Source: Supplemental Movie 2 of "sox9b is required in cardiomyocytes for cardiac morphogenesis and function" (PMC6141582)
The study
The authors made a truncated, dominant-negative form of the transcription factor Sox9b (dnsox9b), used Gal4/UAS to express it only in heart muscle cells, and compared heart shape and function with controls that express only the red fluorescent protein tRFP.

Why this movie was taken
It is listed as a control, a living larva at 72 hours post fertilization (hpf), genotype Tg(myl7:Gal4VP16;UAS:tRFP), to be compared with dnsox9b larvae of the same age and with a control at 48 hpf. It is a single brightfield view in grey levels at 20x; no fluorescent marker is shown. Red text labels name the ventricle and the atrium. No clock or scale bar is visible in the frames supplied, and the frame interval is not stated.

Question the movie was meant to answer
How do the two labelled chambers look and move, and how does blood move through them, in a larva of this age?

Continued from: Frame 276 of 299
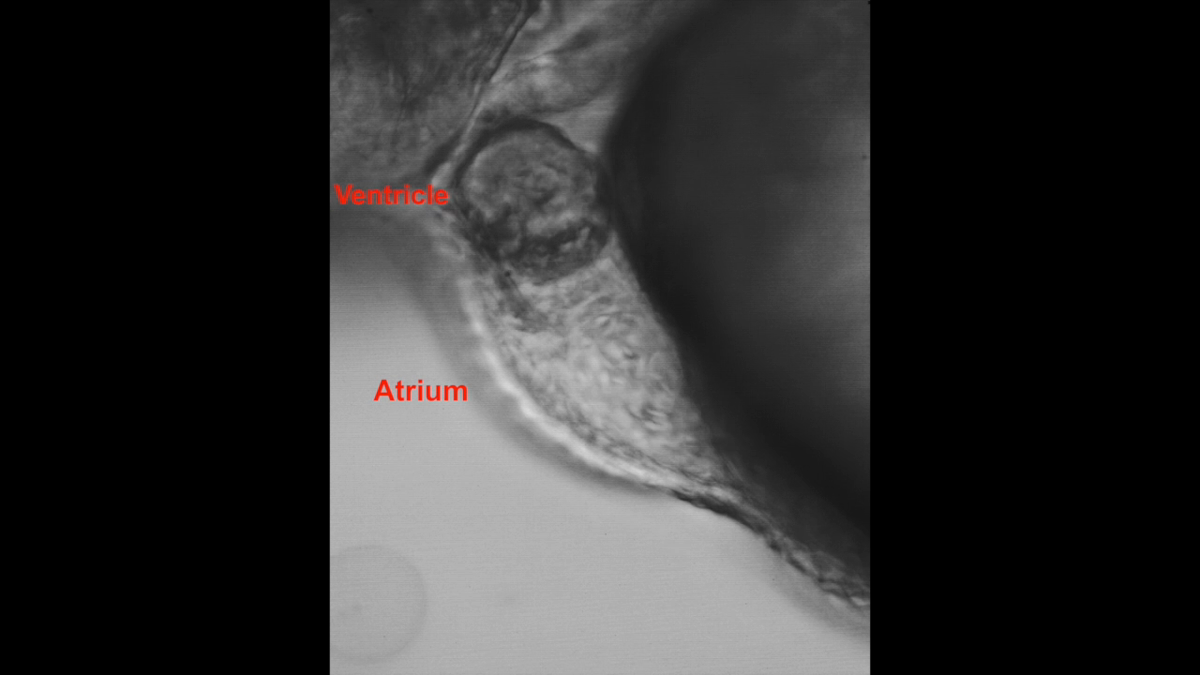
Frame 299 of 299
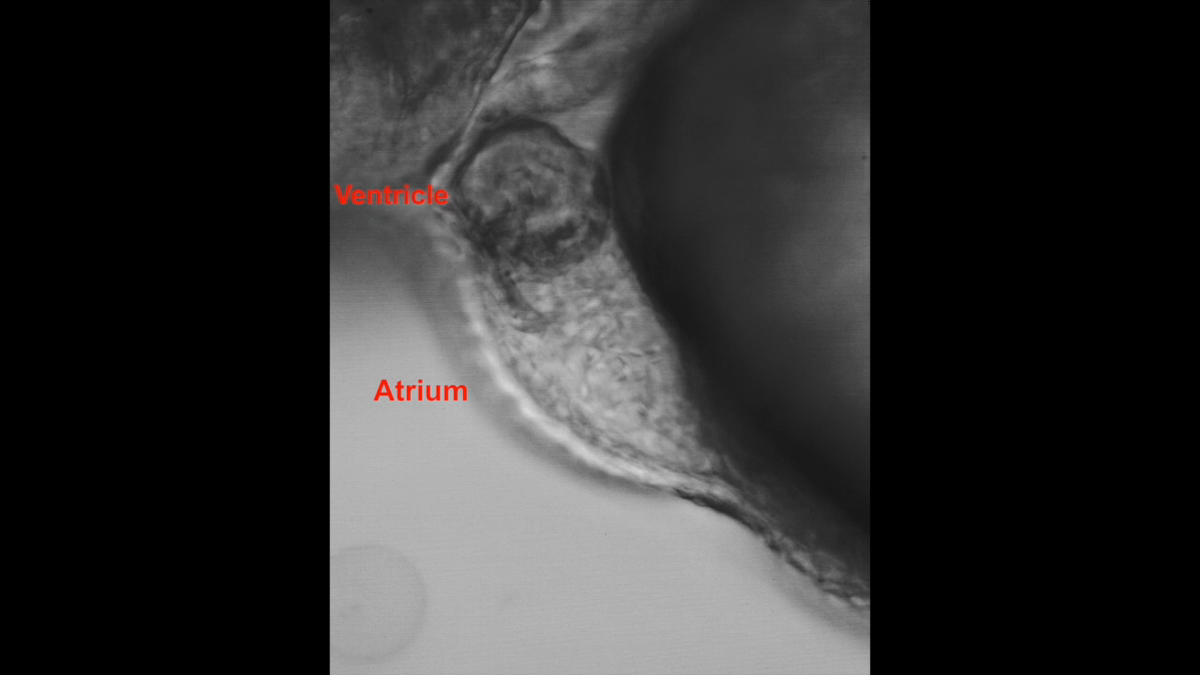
The heart completes one more regular beat and ends near full ventricular emptying. The ventricle is slightly shorter than before, with a more broken slit, as expected about two frames later in the cycle, so the control's rhythm and stroke hold to the end.

The atrium's venous end draws in and its cells smear while the ventricle is still small, again suggesting that the atrium starts the transfer. The ventricle then fills abruptly, pauses and shortens gradually, with the crease between its two parts again present during shortening, as expected of folding wall. The atrium is pale and streaked early in systole, while its wall moves back out, then regains distinct cells, consistent with venous refilling.

The finger of tissue beside the body wall again ends in a curved tip, next to a pale gap in the atrial blood, as it has at earlier ventricular emptyings. Its recurrence argues for a fixed structure rather than a passing clump of cells. Canal or developing valve tissue is plausible, but no leaflet closure is visible, so one-way flow remains inferred.

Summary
The larval heart works as two pumps in series, with the thin-walled atrium collecting venous blood and squeezing it toward the muscular ventricle, which presumably ejects it into the outflow tract. The ventricle starts small at frame 1, springs open between frames 4 and 6, and is largest around frame 9. It is contracting by frame 17, when its wall thickens and its atrial-side lumen closes to a slit, and it nears its smallest size around frame 22. Meanwhile the atrium relaxes, lengthens and refills with packed blood cells.

The movie holds 14 fillings, 21.3 frames apart, each with a steep filling stroke of about five frames and a contraction lasting more than ten. The ventricle shortens by about 40% of its length in this view, stroke stays nearly constant and no beat is dropped. In each beat the atrium's venous end draws in about three or four frames before the ventricle expands, and the wall along the body-wall side follows, so atrial contraction starts filling, probably aided by ventricular relaxation. Frames 64 and 299 return to nearly the same end-systolic state.

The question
The movie answers this partly. Chamber shape and motion are clear: a rounded ventricle with a distinct muscle rim alternates with a long, blood-filled atrium (frames 1, 6, 11, 17 and 22), and both chambers contract, in the order venous end, atrium, ventricle expansion, ventricular shortening. Blood movement is only partly shown. Atrial cells drift headward as the ventricle fills and again late in its retreat, which fits forward flow and then venous refilling better than backflow. Early in ventricular contraction the atrial cells form curved streaks whose direction cannot be read, so some backflow then is possible; in other work, valve cells at 72 hpf are still too few to prevent it fully (PMC6831700). Crossing of the canal, ejection and valve closure are not resolved. Heart rate cannot be given without a frame interval, and one control larva cannot show what Sox9b does.

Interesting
1. The ventricle's atrial-side lobe closes to a slit while its headward part stays grainy (frames 17 and 232), yet both outer walls start inward together. The lobe may simply have thicker wall or a smaller lumen, leaving residual blood headward; a fast contraction wave is not excluded, and published maps of zebrafish ventricles differ on whether base or apex is activated first (PMC3439475). The closure is clear, but the cause is uncertain. Calcium imaging with fast light-sheet microscopy of wall and blood cells would test this.

2. A finger of tissue beside the body wall, with a curved tip, reappears as the ventricle empties (frames 1, 22, 64 and 299). It could be canal or developing valve tissue, or folded wall. Confidence is low for its identity. An endothelial reporter imaged in three dimensions through the beat would identify it.

3. The atrium works inside a body wall that hardly moves, so its squeeze is easily missed: its own wall draws in by about a fifth of the chamber's width on the body-wall side and less beside the yolk. Confidence is high for the motion, moderate that it is atrial muscle, and low for how much ventricular suction adds to filling and refilling. Tracking labelled red cells at the venous inflow, with atrial contraction blocked optogenetically, would separate suction from venous pressure and atrial pumping.

